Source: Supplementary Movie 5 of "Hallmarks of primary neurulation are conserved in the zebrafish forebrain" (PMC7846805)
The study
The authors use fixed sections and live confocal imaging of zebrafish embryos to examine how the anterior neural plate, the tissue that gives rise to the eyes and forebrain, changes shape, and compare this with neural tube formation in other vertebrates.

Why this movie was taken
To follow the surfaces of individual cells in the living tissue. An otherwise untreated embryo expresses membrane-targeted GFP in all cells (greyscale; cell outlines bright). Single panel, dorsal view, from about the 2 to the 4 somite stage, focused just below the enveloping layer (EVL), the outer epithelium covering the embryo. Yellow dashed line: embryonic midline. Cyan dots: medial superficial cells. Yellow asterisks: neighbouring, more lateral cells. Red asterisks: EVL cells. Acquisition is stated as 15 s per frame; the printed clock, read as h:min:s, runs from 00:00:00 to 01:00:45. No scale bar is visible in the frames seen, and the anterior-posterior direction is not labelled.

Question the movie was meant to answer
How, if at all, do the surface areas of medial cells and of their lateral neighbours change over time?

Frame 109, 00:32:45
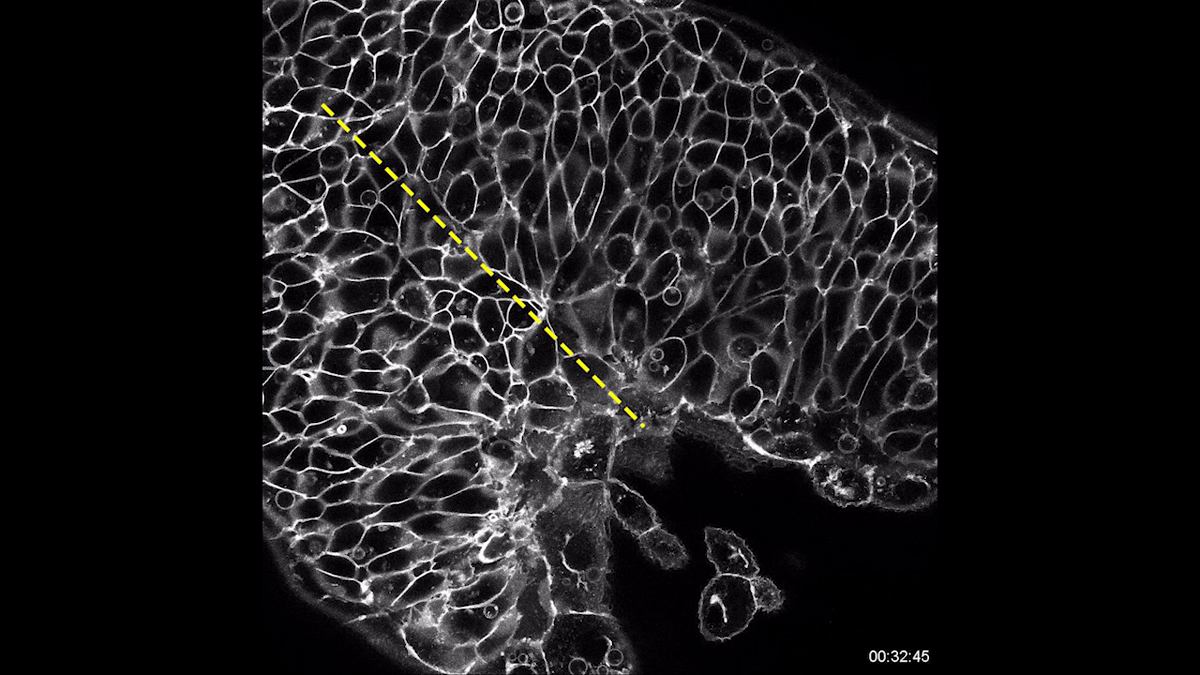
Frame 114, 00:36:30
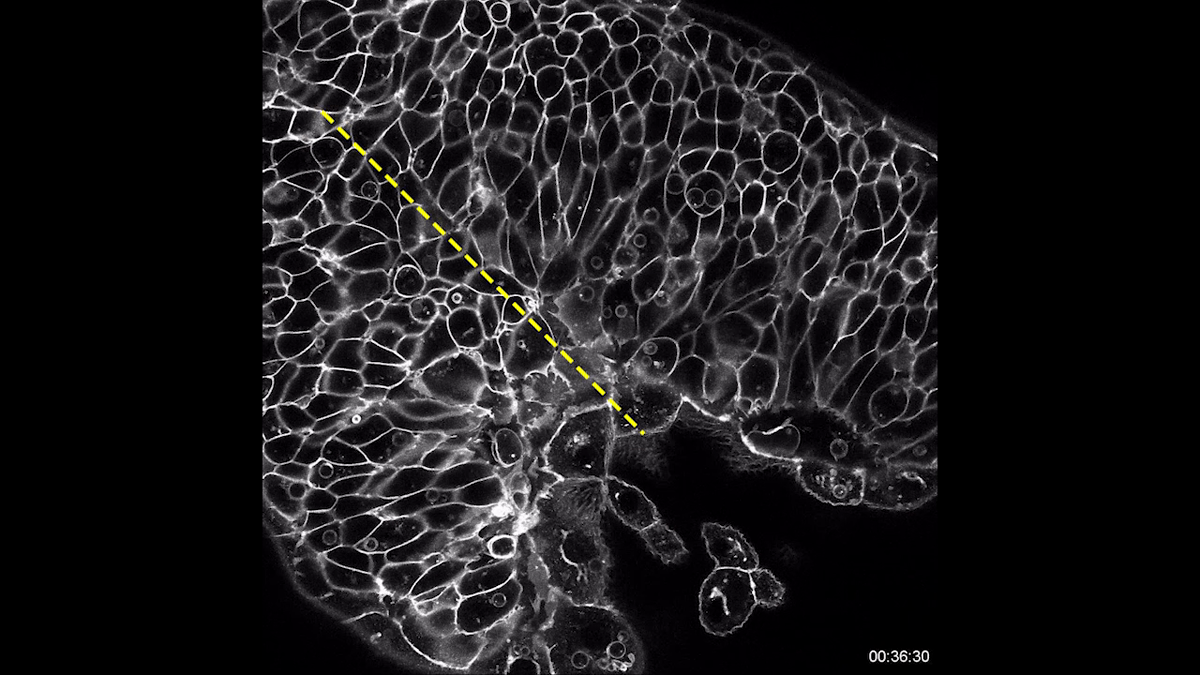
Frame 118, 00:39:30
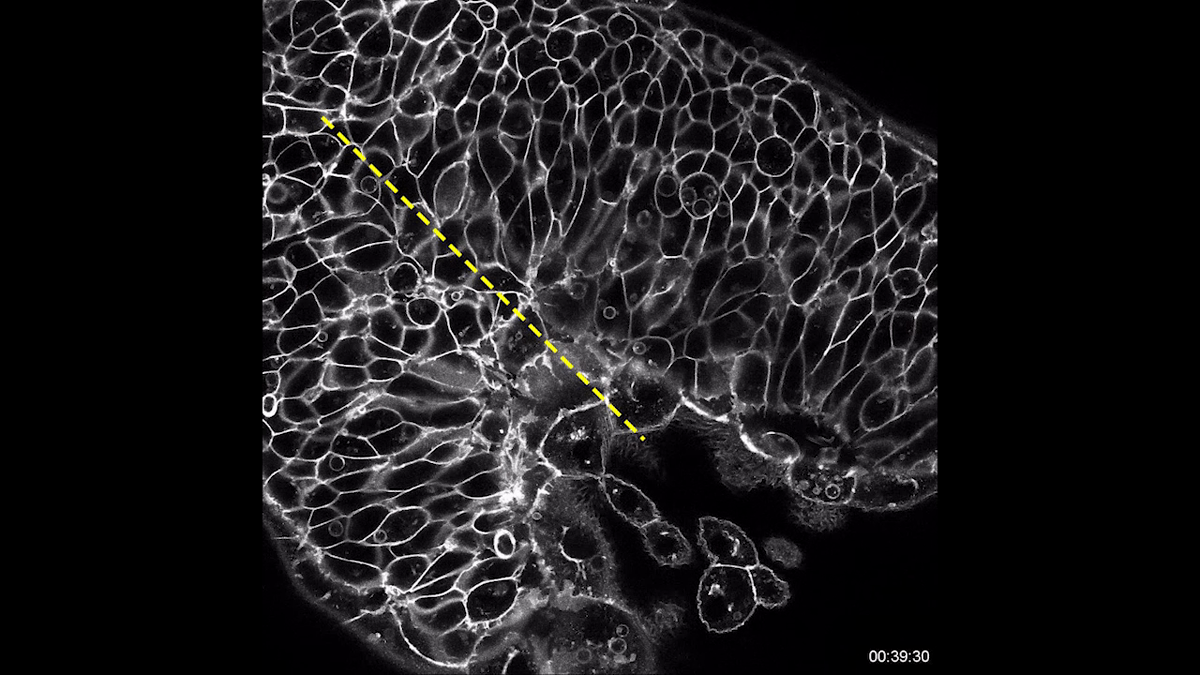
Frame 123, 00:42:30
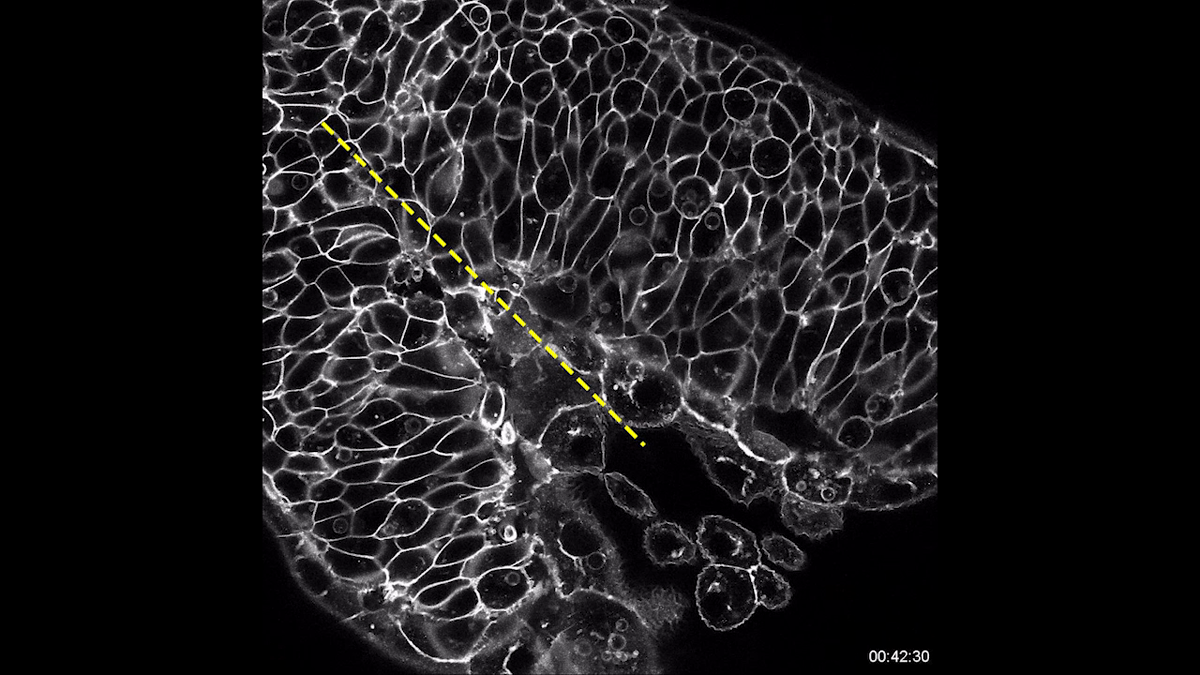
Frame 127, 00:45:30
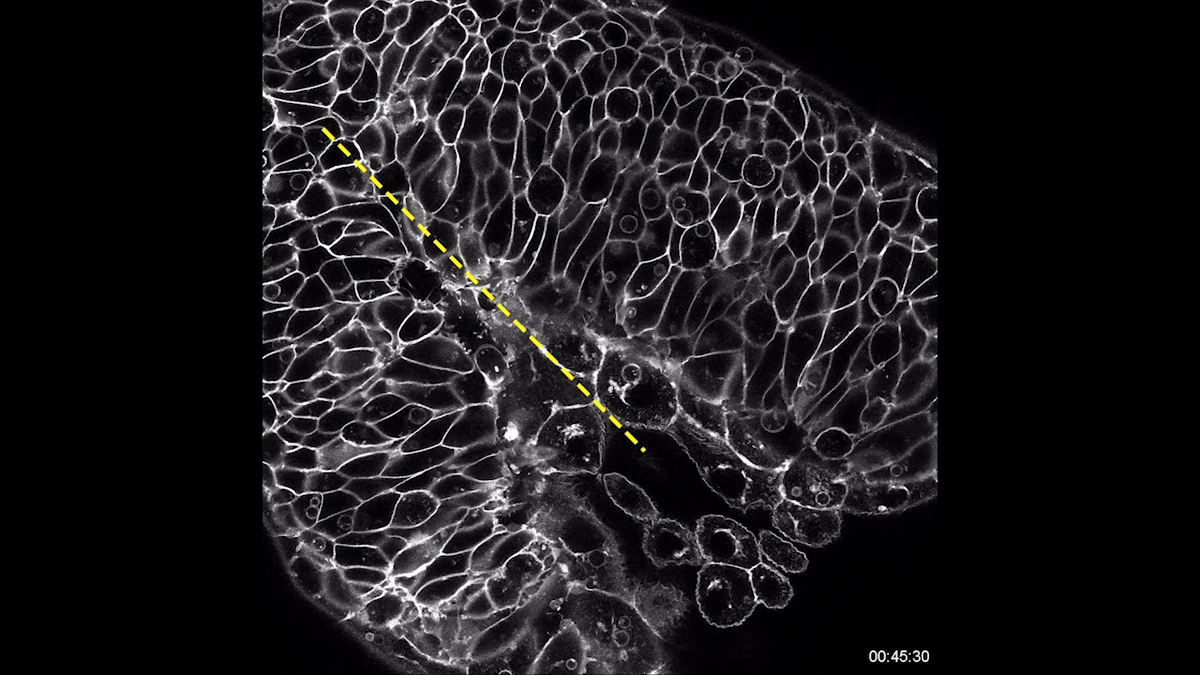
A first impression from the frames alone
A cleft cell cycles between a thick bright contour and a thin expanded one, and reverses direction. Seen: a round cell appears at the boundary by about 32:45 to 36:30, probably the same cell as the bright oval at 41:45. The oval's contour is thick and bright at 41:45 to 42:30, thin and wide at 45:30, bright and narrow at 48:30, lobed with membrane piled behind at 51:30, then faint from 56:45. A dense internal granule helps follow it through a forward move and a return. Inference: membrane may be stored in folds and released into blebs under cortical contraction. A stressed progenitor that lost its neighbours, or a dying extruded cell, could do this; rotation in depth could mimic some brightness change.

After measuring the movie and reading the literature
One loose blebbing cell reverses above neural plate
In the gap between the forming fish forebrain and its outer skin, one detached round cell in one embryo pushes out a thin balloon-like front with bright membrane heaped behind it, shifts about one cell length, then does the same from its opposite end and shifts back before fading.

What cannot be tested comes first: this movie has no contractility or death marker and no full depth, and the one available test of membrane storage, conservation of summed signal, did not support it. The finding is one cell in one embryo.

As the forebrain neural plate folds, a cleft opens between it and the overlying EVL. At the boundary on the starred side a rounded cell comes free around 32-33 min. Outline and a dense granule allow it to be followed almost every 45 s, apart from one defocused frame, so the early round cell and the later oval are very probably the same.

From 41:00 to 43:15 the rim becomes thick and nearly saturated: the fraction above grey 230 rises from 0.06-0.22 to 0.79-0.90, then drops to 0.24 at 45:30, with neighbouring tissue steady. At 44:00-44:45 a thin cap balloons from the upper end while bright material heaps at the lower end, and the granule shifts about 45 px in 2.25 min against about 6 px of tissue drift. A weaker bright phase follows. At 50:45-52:15 the cap is at the lower end and the heap at the upper, and the granule returns about 42 px, against the drift. After 54:30 the section shrinks and its summed signal falls about 3.5-fold inside shrinking hand ellipses; fragments lie nearby, and the left tissue dims slightly too.

"Cycle" is too strong: two unequal bright phases and one reversal. Frames are reported as projections of a very thin stack over 15 s, and the nested arcs at 44:45, with a smeared granule, are best read as motion within one exposure.

The simplest account is bleb-driven shape change and displacement. Rotation or drift alone does not produce caps and heaps at opposite ends, but depth changes probably add to the brightness changes. Passive transport, viability and origin are open; fragments and a condensing neighbour lean slightly towards a dying cell. Of three loose bodies inspected here, only this one moved out and back.

The other four movies opened show none but cannot test it. Passages of the paper, Fig. 6 and the review file do not discuss it; Fig. 7 was not opened. The behaviour is of a known kind: zebrafish progenitors become fast blebbing cells, occasionally in gastrulating embryos, and germ cells feed blebs from invaginations. What is left as new is a single example in the neurula cleft with a swap of ends.

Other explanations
1. Dying or extruded cell with apoptotic-type blebbing, moved passively. FOR: fragments at 141-147, shrinking section, a neighbour condensing to a bright blob, cleft opening at the same time. AGAINST: one large polarised front per move, ends swap, outline persists about 27 min. About 40%; it overlaps with the bleb mechanism.

2. Rotation or depth drift of a constant-shaped cell. FOR: very thin projected section; non-conserved summed signal; final fade. AGAINST: at 125-127 and 134-136 a cap emerges and the granule translates with it, with heaps at opposite ends. As the whole explanation about 10%; as a contributor to brightness changes, likely.

3. Different cells at different times. AGAINST: near-continuous granule and outline. Under 5% for 116-145; about 10% across defocused frame 115.

4. Stray primordial germ cell. FOR: such cells bleb. AGAINST: unexpected position, no marker. About 5%.

5. Early phagocyte. AGAINST: developmental timing (background knowledge), no engulfment seen. About 3%.

6. Display scaling, bleaching or splicing: flat rim references and the duplicate check exclude them for the brightening and reversal; a small left-side dimming may add to the final fade.

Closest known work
NEAREST: PMC4328143 (opened, passages). Zebrafish progenitors become fast 'stable-bleb' amoeboid cells under high contractility or confinement, occasionally seen singly in gastrulating embryos and induced at wounds (8.5 um/min in vivo). Same: balloon-like thin front, dense rear, single detached cell. Differs: gastrula, persistent front; here the neurula cleft, repeated shape change, one reversal. What is left as new: the place and stage, and the swap of ends, in one cell.

PMC8260996 (opened, passages): germ cells bleb, with membrane invaginations at the front supplying blebs (it cites Goudarzi 2017, not opened), and repolarise after tumbling. Same: proposed membrane store and polarity switch. Differs: germ cells, front location.

PMC12509490 (opened, passages): hindbrain neural plate and EVL interface, with space opening at the midline. Same setting; no loose blebbing cell in the passages read.

PMC6391022 and PMC13213987 (abstracts only): bleb inflation without volume change; transient invaginations at the bleb base.

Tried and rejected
Automatic contours failed or were poor at 110, 113, 116, 125 and 133 and were dropped. The nested arcs at 126 as piled membranes or bleb scars: rejected as unproven, since the granule is smeared too. Tracing back before 108: a granule-bearing round cell at 91-95, about 90 px lower, is a possible precursor, but tracking breaks at 96-107, so the origin is unknown. Conservation of membrane signal: not supported, inconclusive. Micron scale unsettled: the figure bar is labelled 10 um (about 0.16 um/px by eye), while the review file's '.3953 microns' would suit a pixel size better (inference). Speeds are therefore left in pixels and cannot be compared with the published 8.5 um/min.

